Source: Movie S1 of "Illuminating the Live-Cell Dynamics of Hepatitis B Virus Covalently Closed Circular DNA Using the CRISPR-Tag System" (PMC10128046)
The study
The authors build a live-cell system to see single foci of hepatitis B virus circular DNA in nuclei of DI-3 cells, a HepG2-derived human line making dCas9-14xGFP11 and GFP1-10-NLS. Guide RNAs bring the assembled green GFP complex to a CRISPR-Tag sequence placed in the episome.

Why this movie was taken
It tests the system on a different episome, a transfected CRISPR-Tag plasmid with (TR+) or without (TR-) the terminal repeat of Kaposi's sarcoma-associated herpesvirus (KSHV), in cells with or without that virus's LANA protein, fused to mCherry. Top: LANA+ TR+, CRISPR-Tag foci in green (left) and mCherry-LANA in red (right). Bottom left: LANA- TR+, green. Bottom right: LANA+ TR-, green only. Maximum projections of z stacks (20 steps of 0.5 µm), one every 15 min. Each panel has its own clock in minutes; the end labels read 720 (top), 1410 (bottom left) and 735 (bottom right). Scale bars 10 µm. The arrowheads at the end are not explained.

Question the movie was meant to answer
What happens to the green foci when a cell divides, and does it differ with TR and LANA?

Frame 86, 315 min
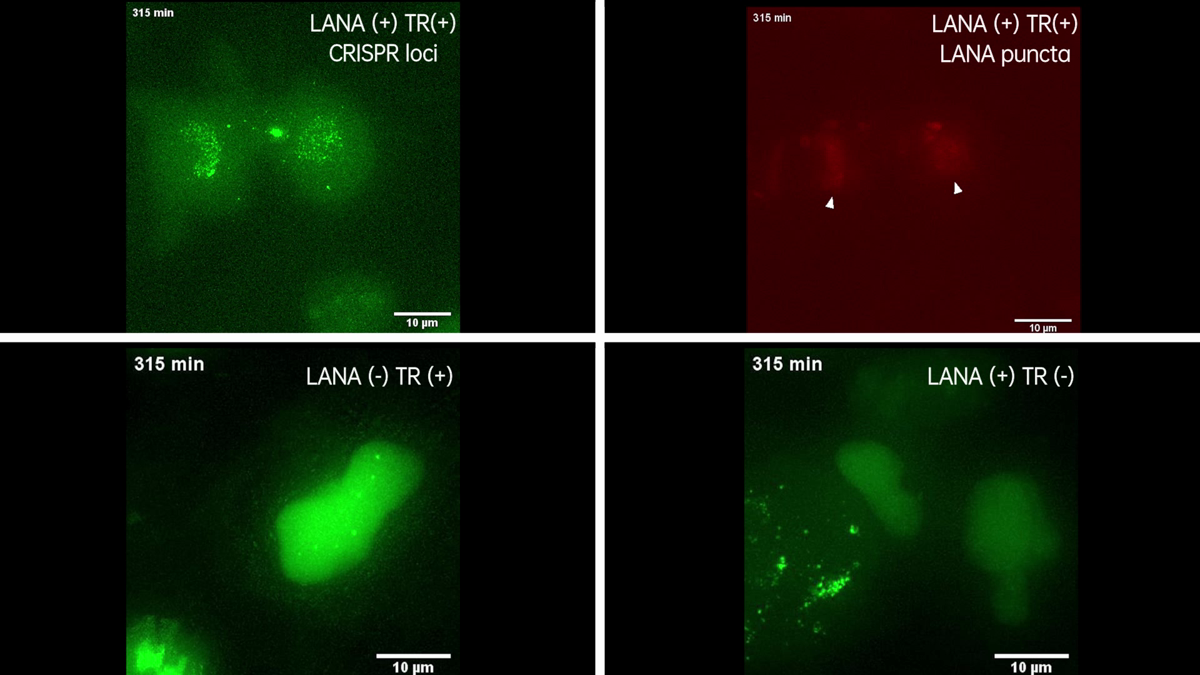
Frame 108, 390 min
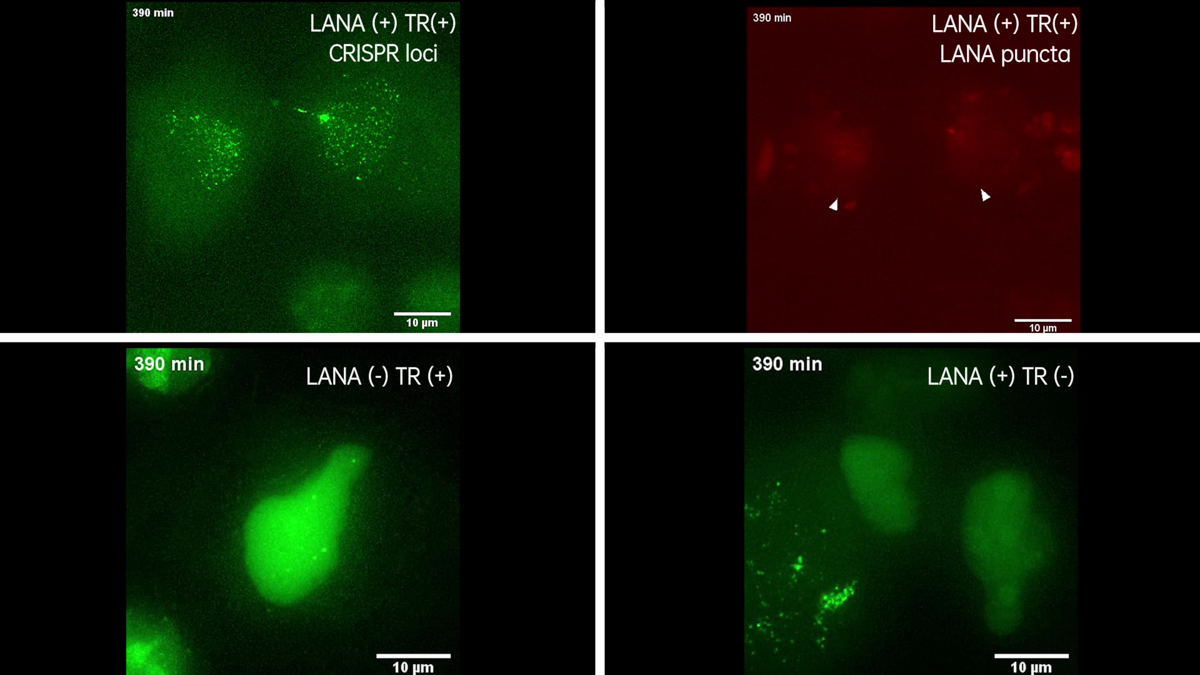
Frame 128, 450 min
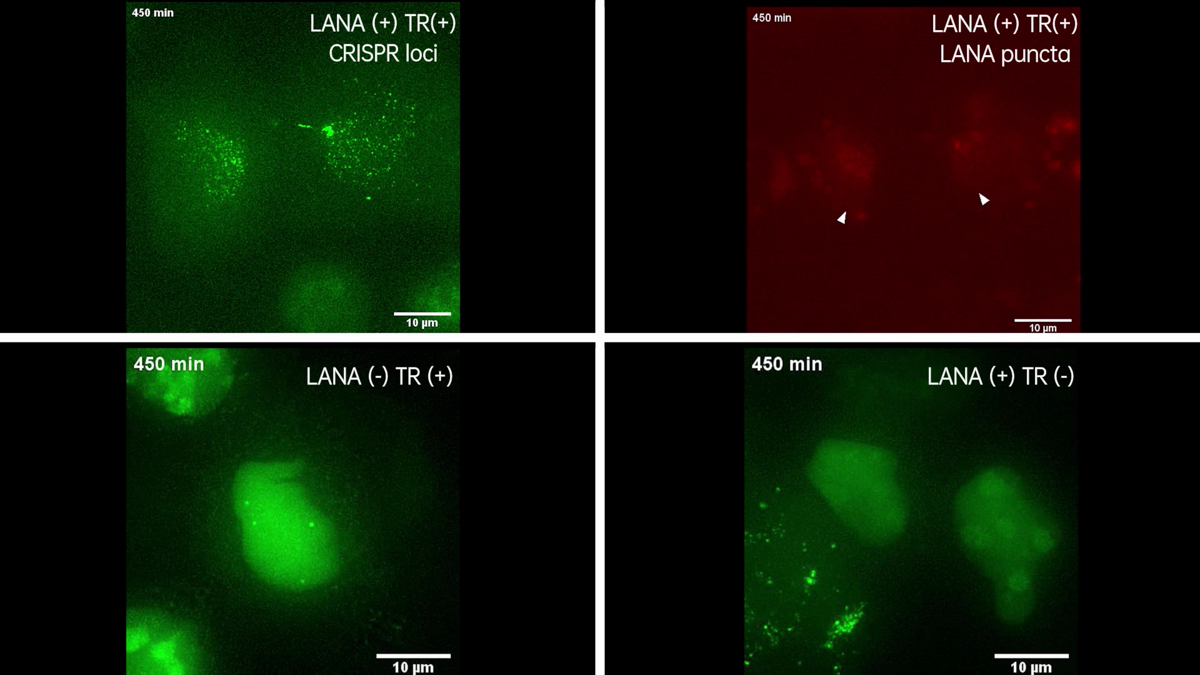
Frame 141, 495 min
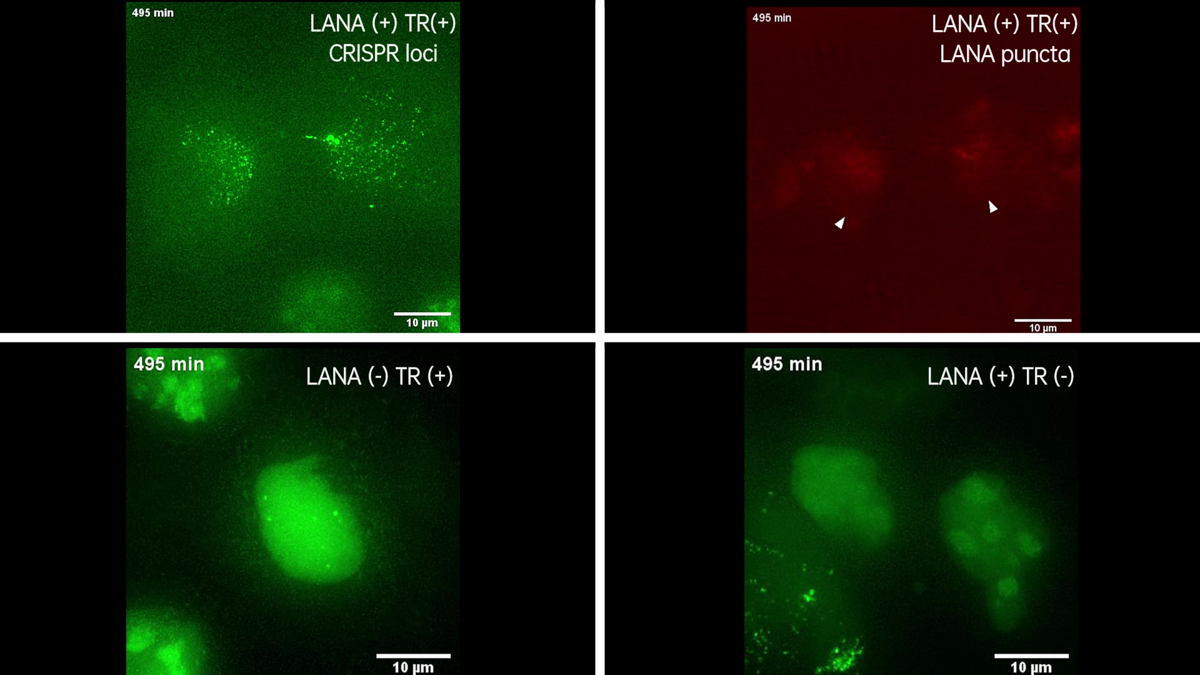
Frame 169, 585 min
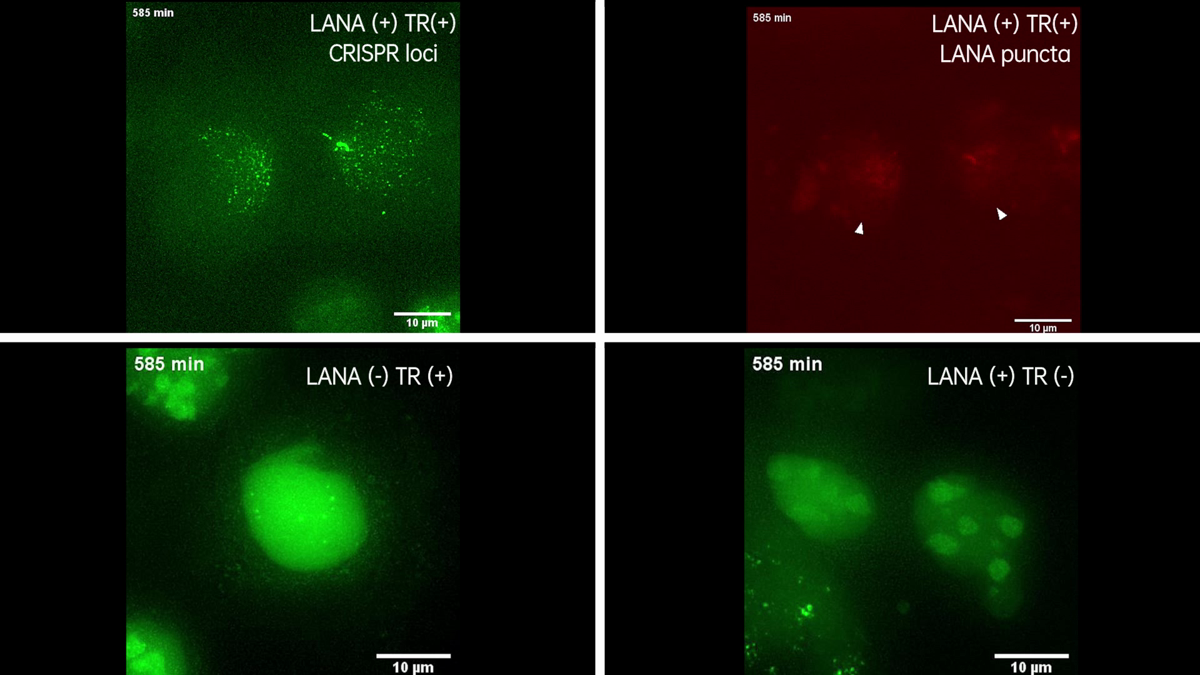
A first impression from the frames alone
Plasmid foci spread on apparent chromatin, but the NLS reporter never visibly re-forms a bounded nucleus. Seen: before division, haze filled a sharp nucleus. Afterwards many sharp foci persist for about 7 h, but no bounded nuclear haze returns and the cytoplasmic haze only fades. Both control pairs re-import reporter within about an hour of dividing, and a faint neighbouring nucleus stays visible in the same field, so general defocus or bleaching is a poor explanation. Inference: about 100 plasmids may soak up the free complex, or plasmid/LANA-loaded chromatin may delay envelope sealing or import. If the second holds, the foci are retained on chromatin in an abnormal nucleus, not in a healthy interphase one.

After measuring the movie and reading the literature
Daughter nuclei fail to refill with green reporter
In the one filmed cell that carried both the viral protein and its matching plasmid, neither of the two daughters formed a sharply bounded green nucleus in almost seven hours after division, although the plasmid dots stayed sharp; all seven comparison divisions did form one.

This rests on one division, with no envelope marker, DNA dye or second nuclear cargo; the tests that would establish a defective nucleus could not be run.

The green complex carries nuclear localisation signals. It fills the interphase nucleus, floods the cell in mitosis, and normally returns to each daughter. In the only LANA+ TR+ division filmed, 2 of 2 daughters show no sharply bounded green nucleus from 330 to 720 min. In 7 of 7 comparison divisions bounded nuclei return: two measured in this movie, four in Movie S3 and one in Movie S2 judged largely by eye.

Before division, haze in the foci area was 101-142 grey levels and the cytoplasm was near background. Afterwards the cytoplasm jumps to about 40 and is still 38 and 28 at 390 min. Haze between foci drops to 27-29 by 720 min, under a third of the mother, falling off without an edge. A neighbour nucleus is stable to 390 min but a quarter dimmer by 720, so bleaching does not explain the early absence, though it may add to late fading.

Some measurements cut the other way. Haze over the foci area stays above the outer ring, 57 against 18 and 47 against 9 at 390 min. Green in foci-free LANA zones is 1.1-1.7 times the surrounding shell. The right daughter's inner haze rises from 22 to 29 late. LANA stays concentrated in round areas and one foci area widens to about 290 um2. Weak enrichment in a partly working nucleus is therefore possible.

Of the first reader's two causes, soaking-up by plasmids fits less well: the mother had many foci with bright haze, individual foci do not brighten, and unused reporter lingers in the cytoplasm. Yet summed spot signal rises 20-35%, so it is not excluded. Weak or failed sealing, retention or import fits better, at about even odds. Its cause is untested. LANA without TR and TR without LANA each recovered in one division; the combination, plasmid load, a possible bridge or an accident all remain.

Fig 5D and 5F print this cell as 'G1' without comment, and competition for dCas9 is discussed only for HBV DNA. The nearest known work is delayed return of GFP-NLS after CC2D1B or CHMP7 silencing. What is left as new is one unexplained cell, useful mainly as a caution that dots retained after division need not lie in a healthy nucleus.

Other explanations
1. PLASMIDS SOAK UP FREE COMPLEX (about 15% as main cause). For: the source paper suggests clustered targets compete for dCas9, with poor signal at 20 or more loci; detected foci and summed spot amplitude rise about 20-35% after division. Against: median amplitude does not rise; the mother carried many foci and bright haze; a sink in working nuclei should drain the cytoplasm early, which it does not. Not excluded, because foci in the mother are partly masked and clipped.

2. REPORTER LOST OR NO LONGER IMPORTABLE (about 15%). For: haze falls about 40% from 345 to 720 min, more than the neighbour. Against: the same parental reporter returns in 7 of 7 other divisions. Needs a second cargo.

3. GEOMETRY, PROJECTION, DISPLAY (about 12%): flat daughters, limited z range (the paper admits this in mitosis), deconvolution, maximum projection. For: weak enrichment is present and may be blurred. Against: sharp foci and a visible neighbour.

4. BRIDGE, RUPTURE OR STRESSED CELL (about 8% apart from the main reading, otherwise a route to it). For: clump, bar and stray foci between daughters. Against: both daughters affected for the whole record, no death morphology. Not tested by any marker.

5. BLEACHING ALONE: rejected for the early absence (neighbour 44 at 240 min, 47 at 390), a possible contributor late (33 at 720).

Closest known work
Nearest opened: PMC6286407 (passages). CC2D1B or CHMP7 silencing delays recovery of nuclear GFP-NLS after division without altering the rate of nuclear expansion. Same: late return of an NLS reporter, with expansion continuing. Differs: gene silencing with cell statistics; no plasmid or LANA. Left as new: a similar picture in one unsilenced cell with LANA and many TR plasmids.

PMC8776997 (passages): transfected plasmid is wrapped by envelope-like membrane or associated with chromosomes at telophase. No host-nucleus import failure in the passages read.

PMC10878079 (passages): LANA protects KSHV episomes from degradation. No post-mitotic import defect in the passages read.

PMC10128046 (source, opened): prints this cell without comment on the haze.

Found by search, not opened: PMC5069351, PMC11379398, PMC10559310.

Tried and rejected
MCherry-LANA as an independent import cargo: not decisive, because it binds chromatin and red granules surround it. Exact focus counting: rejected, as the inverted image returns about half as many hits. A single nuclear/cytoplasmic ratio: unreliable, because focus blur raises the inside and the ring includes empty field. The LANA-zone test was not run on control daughters; the simpler mask ratios there were 2.0-3.7 without background subtraction and are not directly comparable. An earlier statement that inner haze never rises was wrong for the right daughter (22 to 29) and is corrected here. Bleaching and field offset checked with the neighbour and background.

